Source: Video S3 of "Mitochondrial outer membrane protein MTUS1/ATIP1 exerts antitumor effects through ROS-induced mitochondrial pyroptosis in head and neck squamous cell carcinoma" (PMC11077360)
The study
The authors raise or lower MTUS1/ATIP1 in human head and neck squamous cell carcinoma (HNSCC) cell lines using lentiviruses, and test what this does to mitochondria, cell state and tumour growth.

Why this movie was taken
It shows the MTUS1/ATIP1-overexpressing group; a companion movie shows the control group. Live cells in a 96-well plate were filmed under normal culture conditions on a Lionheart FX automated microscope. It is a single greyscale panel that looks like phase contrast; no fluorescent marker is described, so brightness reports optical appearance only. The clock runs from 0:00:00 to 24:00:00. The methods say one image every 10 min, but 181 frames over 24 h suggests about 8 min, so the interval is unsure. Scale bar 100 µm. The legend does not name the cell line; the corresponding main figure uses SCC9, so SCC9 is likely but not certain. No treatment label is printed in the frames.

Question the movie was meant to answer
Do the shape, size and surface of cells overexpressing MTUS1/ATIP1 change over 24 h, and if so, how, when and in how many cells?

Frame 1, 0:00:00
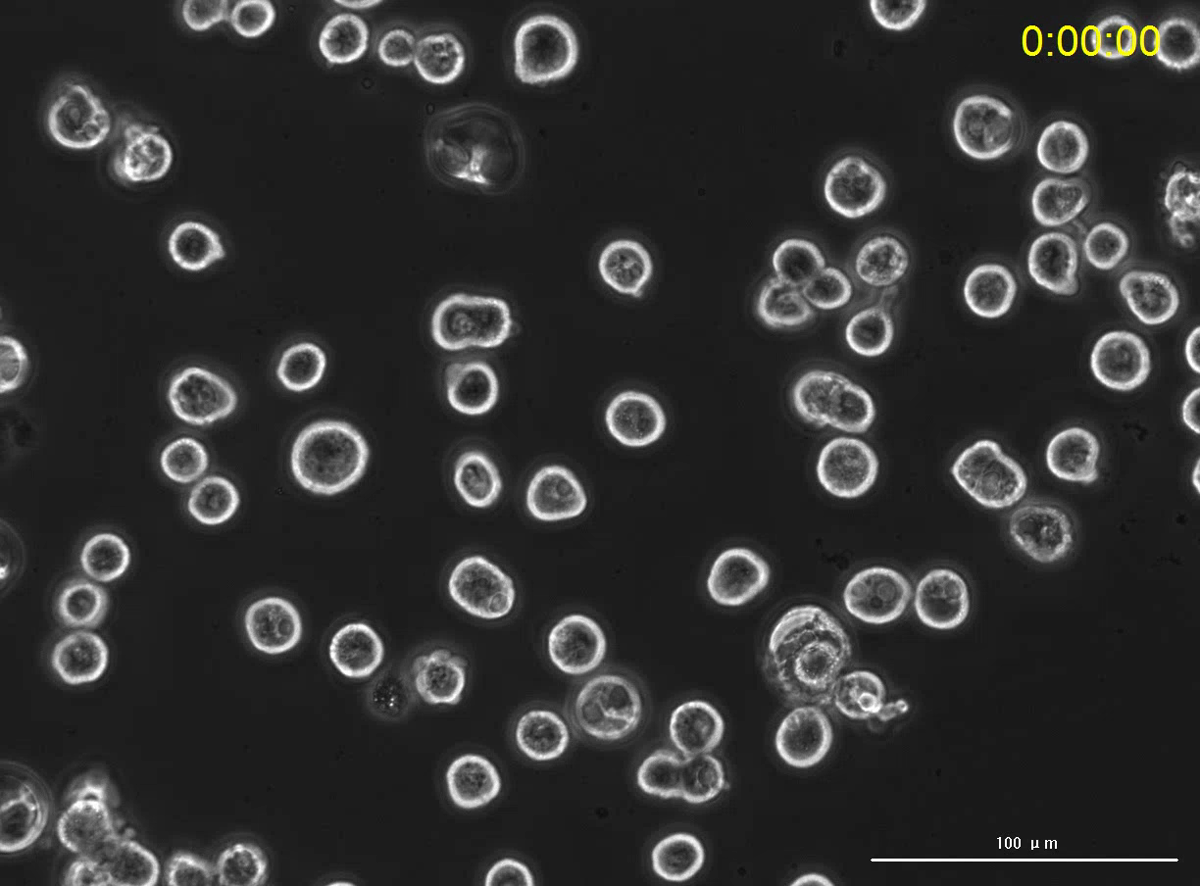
These are human head and neck squamous carcinoma cells, probably SCC9, engineered to overexpress MTUS1/ATIP1, a candidate tumour suppressor that other work links to mitochondria and microtubules. Squamous carcinoma cells normally grip the substrate through integrins, spread on actin and join neighbours by cadherin and desmosomal contacts. Mitochondria supply the ATP for this and for the ion pumps that hold cell volume steady, and they can also trigger regulated death. The experiment asks whether excess MTUS1/ATIP1 alters that balance, which could show as spreading, blebbing, shrinkage, swelling or rupture.

At the start, almost all cells are unspread: about 20 µm across, rounded and strongly refractile, without lamellipodia, lying singly or in small clusters. They were probably recently seeded, although poor adhesion or stress would look similar, and so many round cells are unlikely all to be mitotic. Most keep a smooth, continuous edge and dense cytoplasm, suggesting intact membranes. A minority already differ: several contain large vacuoles, some bear small surface protrusions or blebs, and one large, pale cell near the top has its cytoplasm squeezed into bright strips around clear compartments, so it is probably hugely vacuolated; whether it is still sealed cannot be told. One small, dark granular remnant has probably already ruptured. One large body encloses a rounder one, possibly a cell-in-cell structure. Some damage therefore predates the recording, so only changes from here, compared with the control, can be informative.

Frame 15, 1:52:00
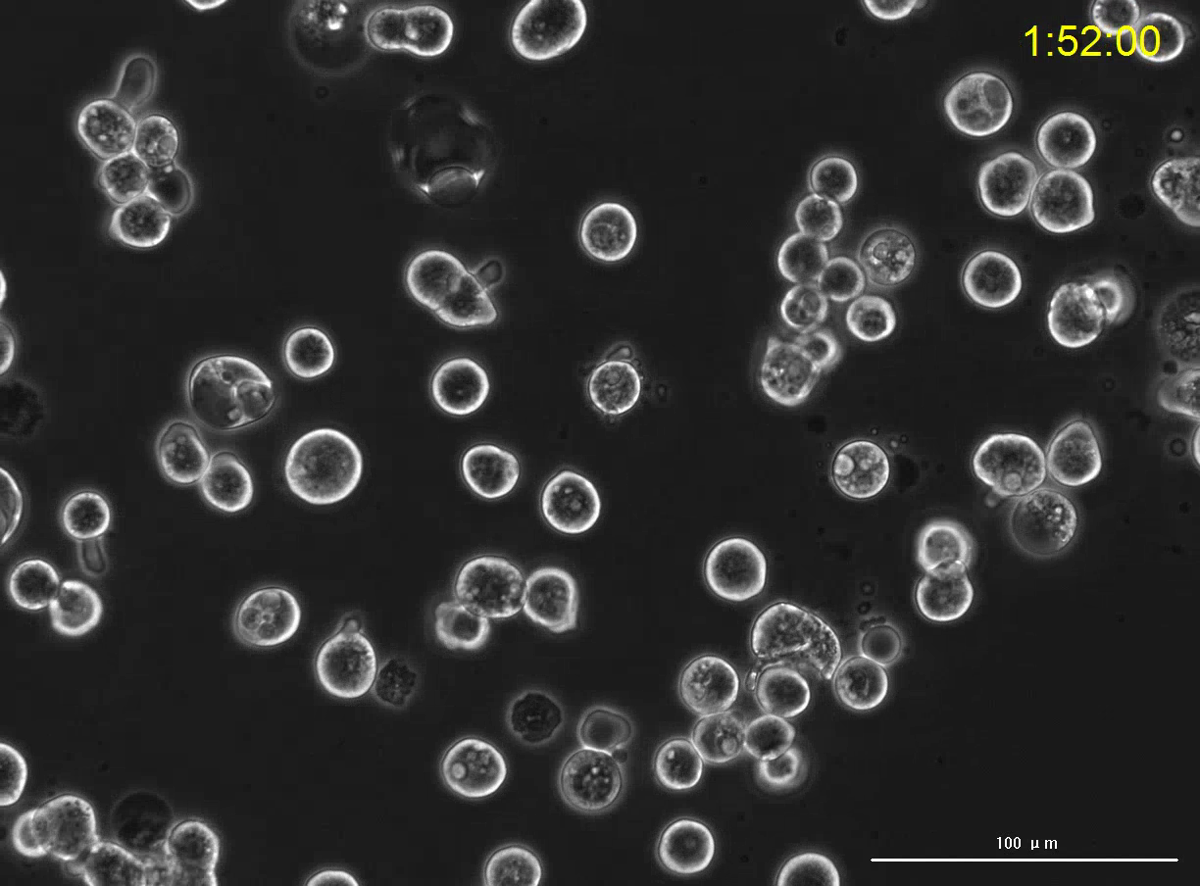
Over these two hours the cells fail to spread, and a growing minority lose control of cortex and volume. Some extend smooth, clear blebs, as expected where membrane peels off the actin cortex and cytosolic pressure inflates it. One cell's long bleb, out at 1:12, is gone by 1:20 and a new one forms by 1:44, so not all blebbing is terminal. Two other cells turn from smooth to rough-surfaced and blebbed within about 16 minutes and shed vesicles, and one of them now holds large vacuoles.

Several cells swell, pale or vacuolate, suggesting failing ion and water balance. One is granular by 0:40, has its granules pushed aside by clear fluid at 1:12 and is a dark remnant by 1:20, so the last step, probably membrane rupture and loss of cytosol, takes less than one frame interval. The giant pale cell near the top instead tumbles and changes shape with its bright strips of cytoplasm intact, so it is probably sealed. This staggered, cell-by-cell course fits lytic death or late apoptosis with secondary necrosis; shape alone cannot separate them.

The cell-in-cell reading is strengthened: between 0:40 and 1:12 a smooth round cell appears to emerge, leaving a crescent-shaped host. Most cells remain refractile and intact.

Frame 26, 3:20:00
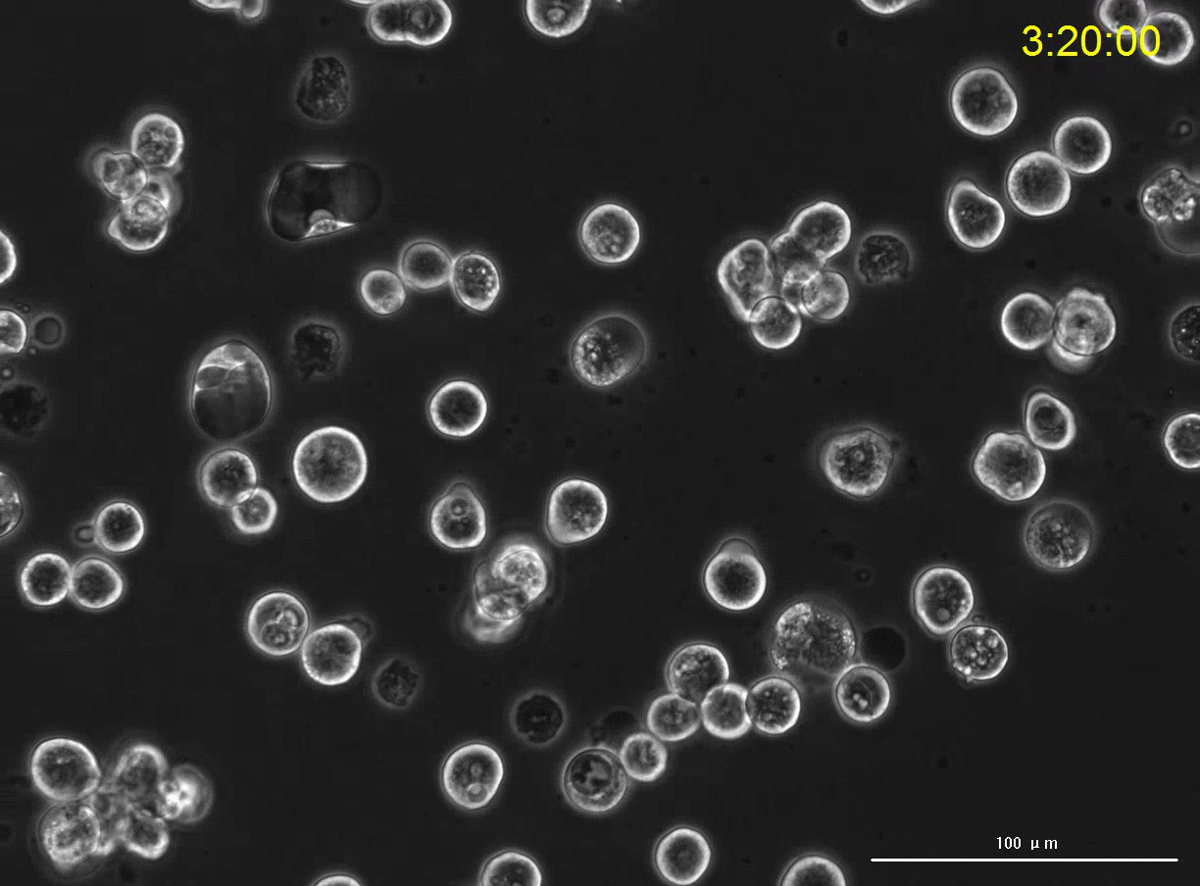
More cells cross from surface stress into membrane failure, and the last step is fast. One small, smooth cell left of centre is still refractile at 2:40, pale at 2:48 and a dark, granular remnant by 2:56. A vacuolated neighbour beside the upper cluster, already pale and granular, holds until 3:04, then collapses to the same state by 3:12. Such sudden loss of phase contrast probably means the membrane has ruptured and cytosolic protein has leaked out, leaving nucleus and organelles.

The run-up varies. The blebbed cell that shed vesicles swells from about 16 to 24 µm, its granules pushed aside by a clear balloon, as if water were entering faster than its pumps and cortex could counter. The crescent-shaped host first rounds up, then pales and swells, whereas another ballooned cell persists throughout.

Some surface changes reverse: a long bleb retracts, and the largest round cell is rough at 2:48 but smooth again by 3:04. Losing a vacuole is not recovery, however. The second vesicle-shedding cell no longer shows its large vacuole by 2:56, yet it is rough and blebbed by 3:12 and swelling by 3:20. Most cells stay refractile, still without clear spreading.

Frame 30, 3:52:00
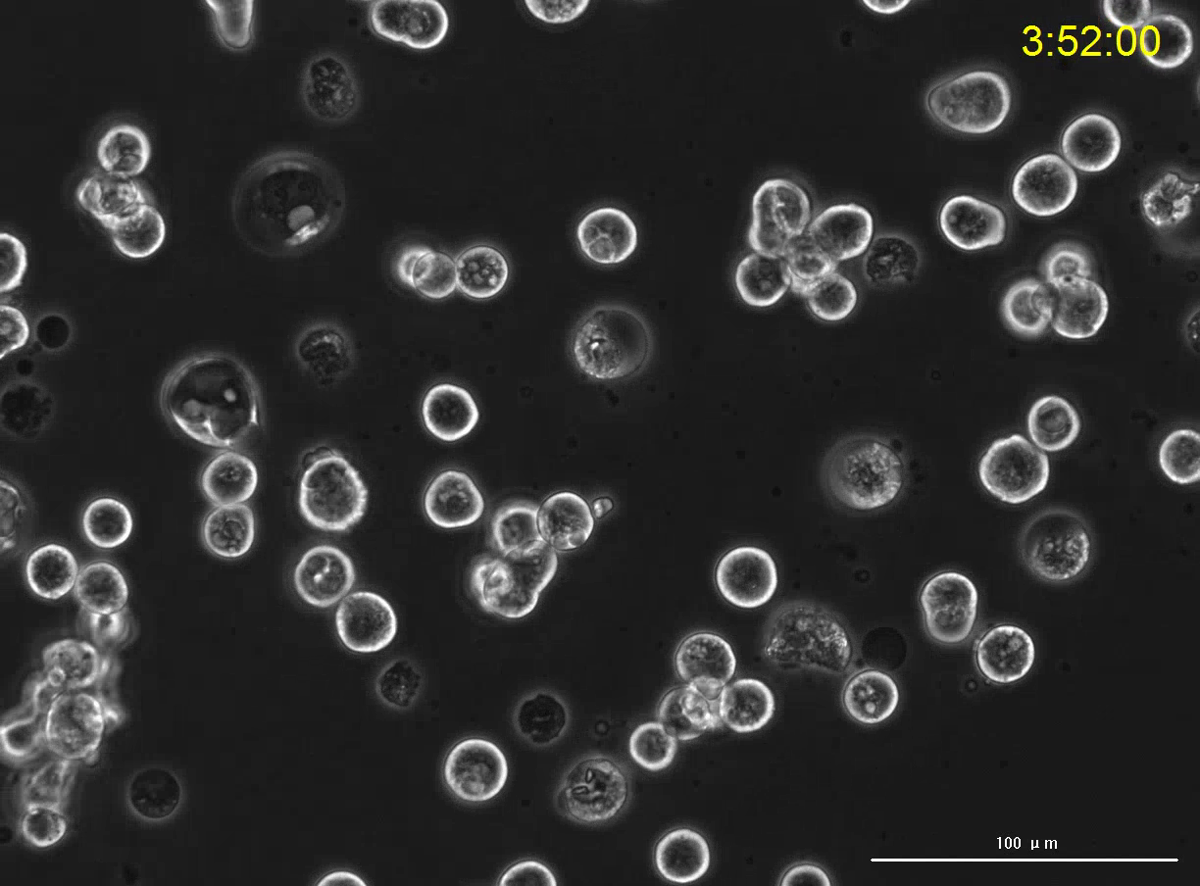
The death programme continues cell by cell, and the surface of some cells is active before any rupture, probably through actomyosin contraction. One of the largest cells, about 23 µm and smooth at 3:20, is rough by 3:28 and blebbed by 3:36. Its blebs keep changing position while its body stays refractile, which suggests repeated local cortical failure and repair with the membrane still sealed. Two other cells each lose a bleb within 8 minutes.

Elsewhere, volume control fails. An irregular cell right of centre becomes a granular core inside a clear balloon, as expected if water enters while membrane detaches from the cortex. A vacuolated cell at lower centre turns pale and granular by 3:44, and the upper large vacuolated body rounds into a low-contrast ghost, both probably after membrane leakage. The lower-left cluster shifts and exposes a dark ghost that it had partly hidden, so that cell's time of death is uncertain. Most cells remain refractile and unspread.

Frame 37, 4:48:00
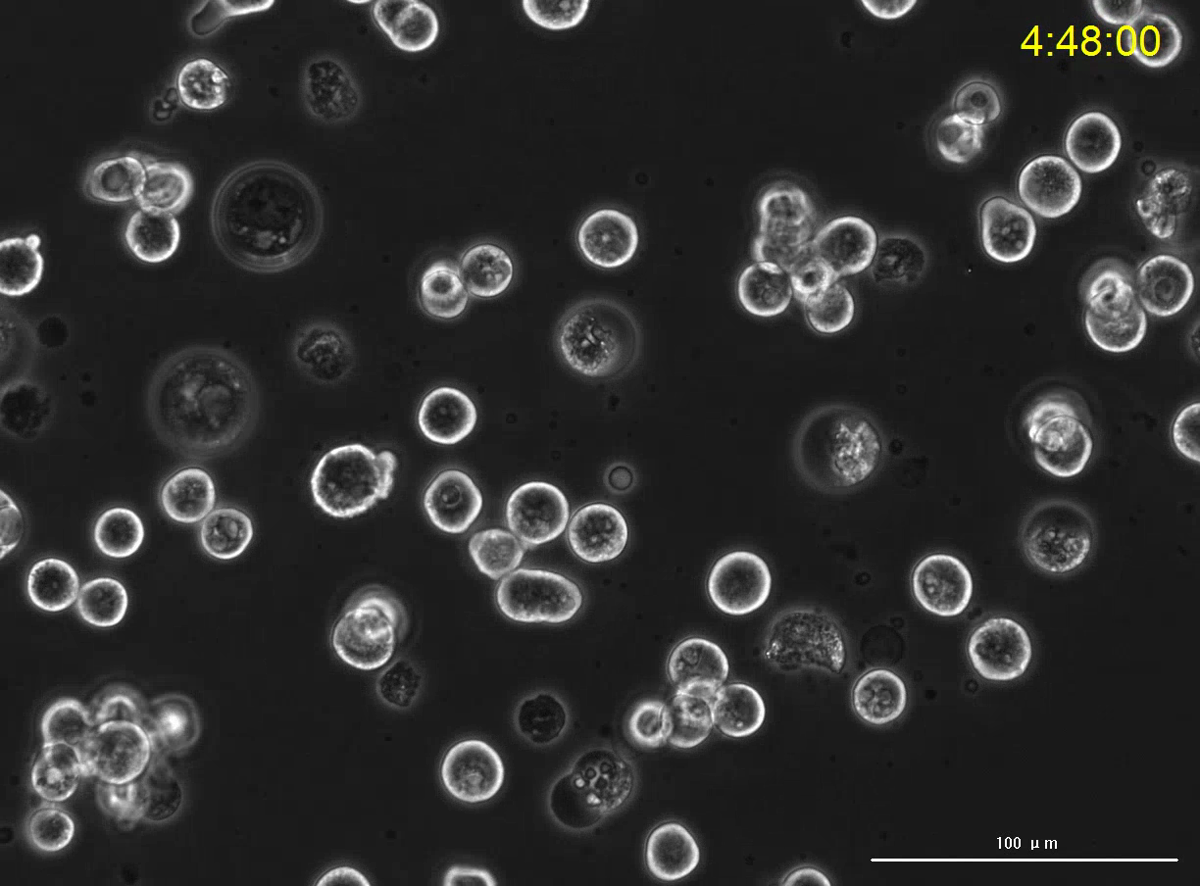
Water control keeps failing in individual cells, and another cell sheds part of itself. At upper left, a cell that is smooth at 4:32 elongates and buds at 4:40, and by 4:48 it is smaller, with vesicles beside it. Two granular cells, right of centre and at lower centre, fail slowly: clear balloons persist beside displaced granules, suggesting water entry and membrane-cortex separation before complete collapse.

The largest vacuolated cell, at left, keeps bright strips of cytoplasm until 4:24, but by 4:32 it is a pale, rounded body about 36 µm across. Rupture could do this, yet a sealed cell that turned its clear vacuoles toward the viewer would look the same, so its membrane state is open.

In contrast, the large blebbing cell stays refractile. A clear bleb prominent at 4:08 is gone by 4:16, retracted or shed, and others form elsewhere, so its cortex is still being remodelled after more than an hour. A central cell's small vesicle rounds up and lies free by 4:48.

Clusters rearrange and cells stack, indicating weak anchorage rather than engulfment. The large upper-right body becomes two smaller ones by 4:40; division, fragmentation and separation of overlapping cells all remain possible. Most cells remain round and intact.

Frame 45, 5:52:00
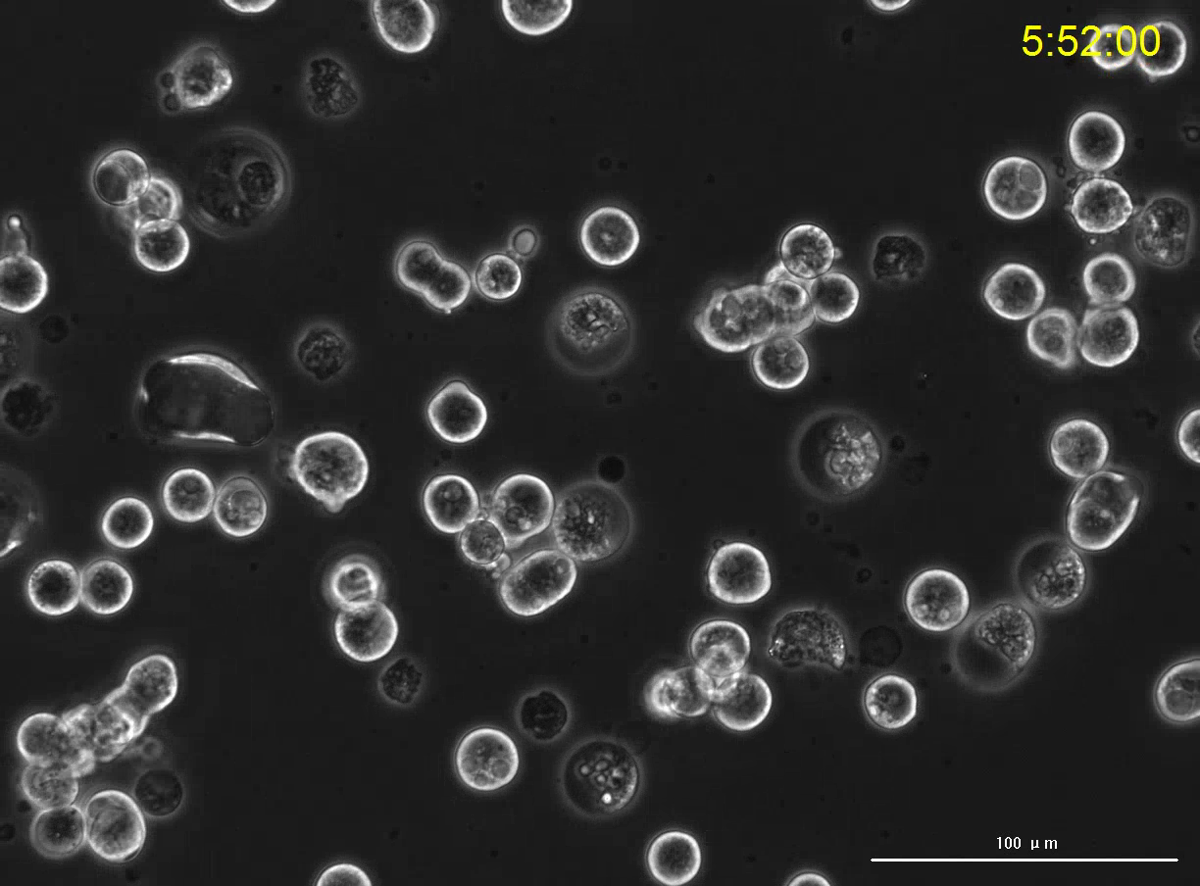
Swelling and membrane stress recruit fresh cells, again one at a time. The refractile cell at the right of the central group turns granular by 5:12 and swells from about 20 to 26 µm. Another, at lower right, fades over the same period, then balloons with its granules pushed aside. Both have probably lost ion and water control; whether their membranes have ruptured is unclear.

Two smooth cells, at upper right and atop the upper cluster, become rough and blebbed between 5:28 and 5:44, and the first has vesicles around it, consistent with abrupt cortical failure. A small cell in the central group and a granular cell left of the upper cluster also bleb or shed vesicles by 5:28. The large blebbing cell remains refractile after more than two hours, so blebbing need not lead to rapid rupture. A left-edge cell raises a clear bleb at 5:36 that is still out at 5:52.

The giant left-hand cell shows bright crescents of cytoplasm again by 5:20 and is elongated around a clear interior by 5:36, so it is probably a sealed, hugely vacuolated cell that is tumbling. Most cells remain round and refractile, with no clear spreading.

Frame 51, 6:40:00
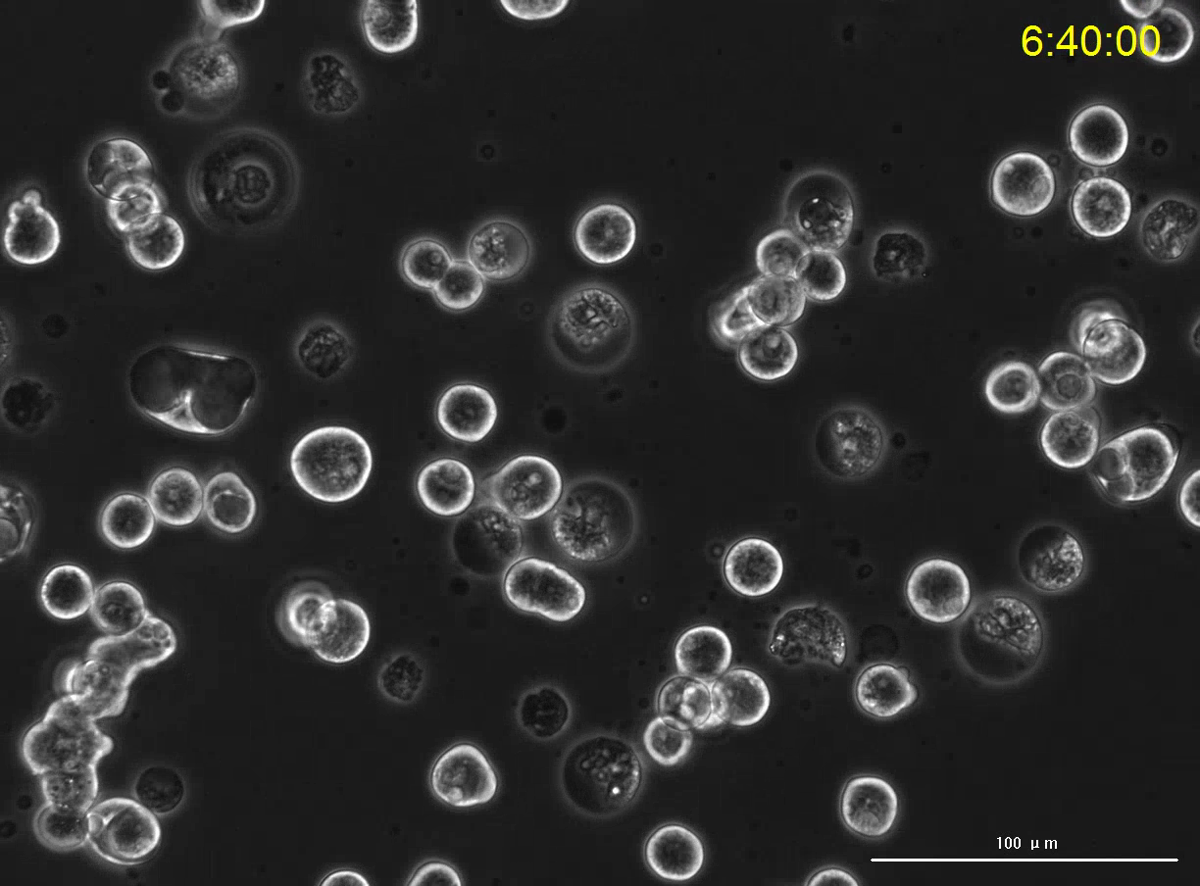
Cortical stress now leads to two opposite outcomes. The large cell that had blebbed for nearly three hours loses its last blebs by 6:32 and becomes smooth, refractile and about 26 µm across, so its actin cortex has probably reattached beneath an intact membrane. Another cell, above the lower cluster, is rough with vesicles at 6:00 but smooth and refractile by 6:40. By contrast, the rough cell atop the upper cluster pales and balloons between 6:24 and 6:40, roughly an hour after it began blebbing. A small cell in the central group and the cell beside the free vesicle, both of which shed vesicles about an hour before, also swell and lose contrast, consistent with failed volume control. The older balloon right of centre collapses, probably after rupture.

The giant left-hand cell alternates between round and elongated, bright-edged views, then shows cytoplasm squeezed between two clear lobes, as expected of an intact, vacuolated cell tumbling.

A right-edge cell travels about 110 µm in 48 minutes without lamellipodia, which indicates drift of an unattached cell rather than crawling.

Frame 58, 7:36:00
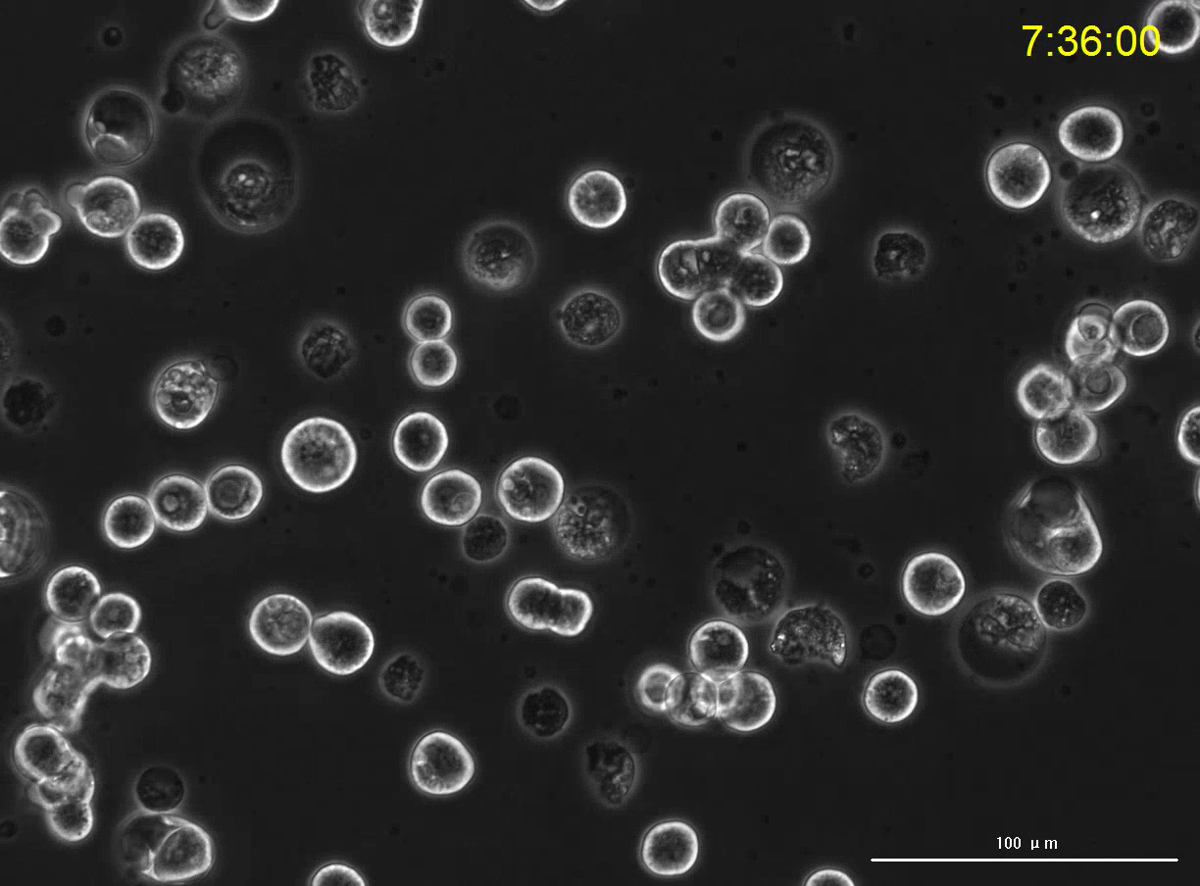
A smooth surface after vesicle release now proves no guarantee of survival. The cell above the lower cluster that shed vesicles at 6:00 is smooth and refractile at 6:48, pale and granular at 6:56, then swells and fades. The upper-right cell that blebbed and shed vesicles near 5:44 had also smoothed, but turns granular by 7:12 and swells. In both, volume control probably fails about an hour or more after the cortex seemed restored.

Two kinds of shrinkage also occur, with opposite meanings. In dying cells the clear balloon is lost and a small granular remnant stays. The ballooned cell in the centre goes from about 28 to 20 µm, mostly between 7:12 and 7:28, and the one at lower centre has collapsed by 7:12. The membrane has probably torn, releasing fluid around the residual nucleus and organelles. The giant left-hand cell instead shrinks from about 40 to 22 µm, folding into smaller lobes by 7:12 and ending compact, refractile and granular. It probably expelled or resorbed its vacuole fluid with its membrane intact, although recovery is not assured.

The long-blebbing cell stays smooth, so its recovery holds; most cells remain refractile and unspread.

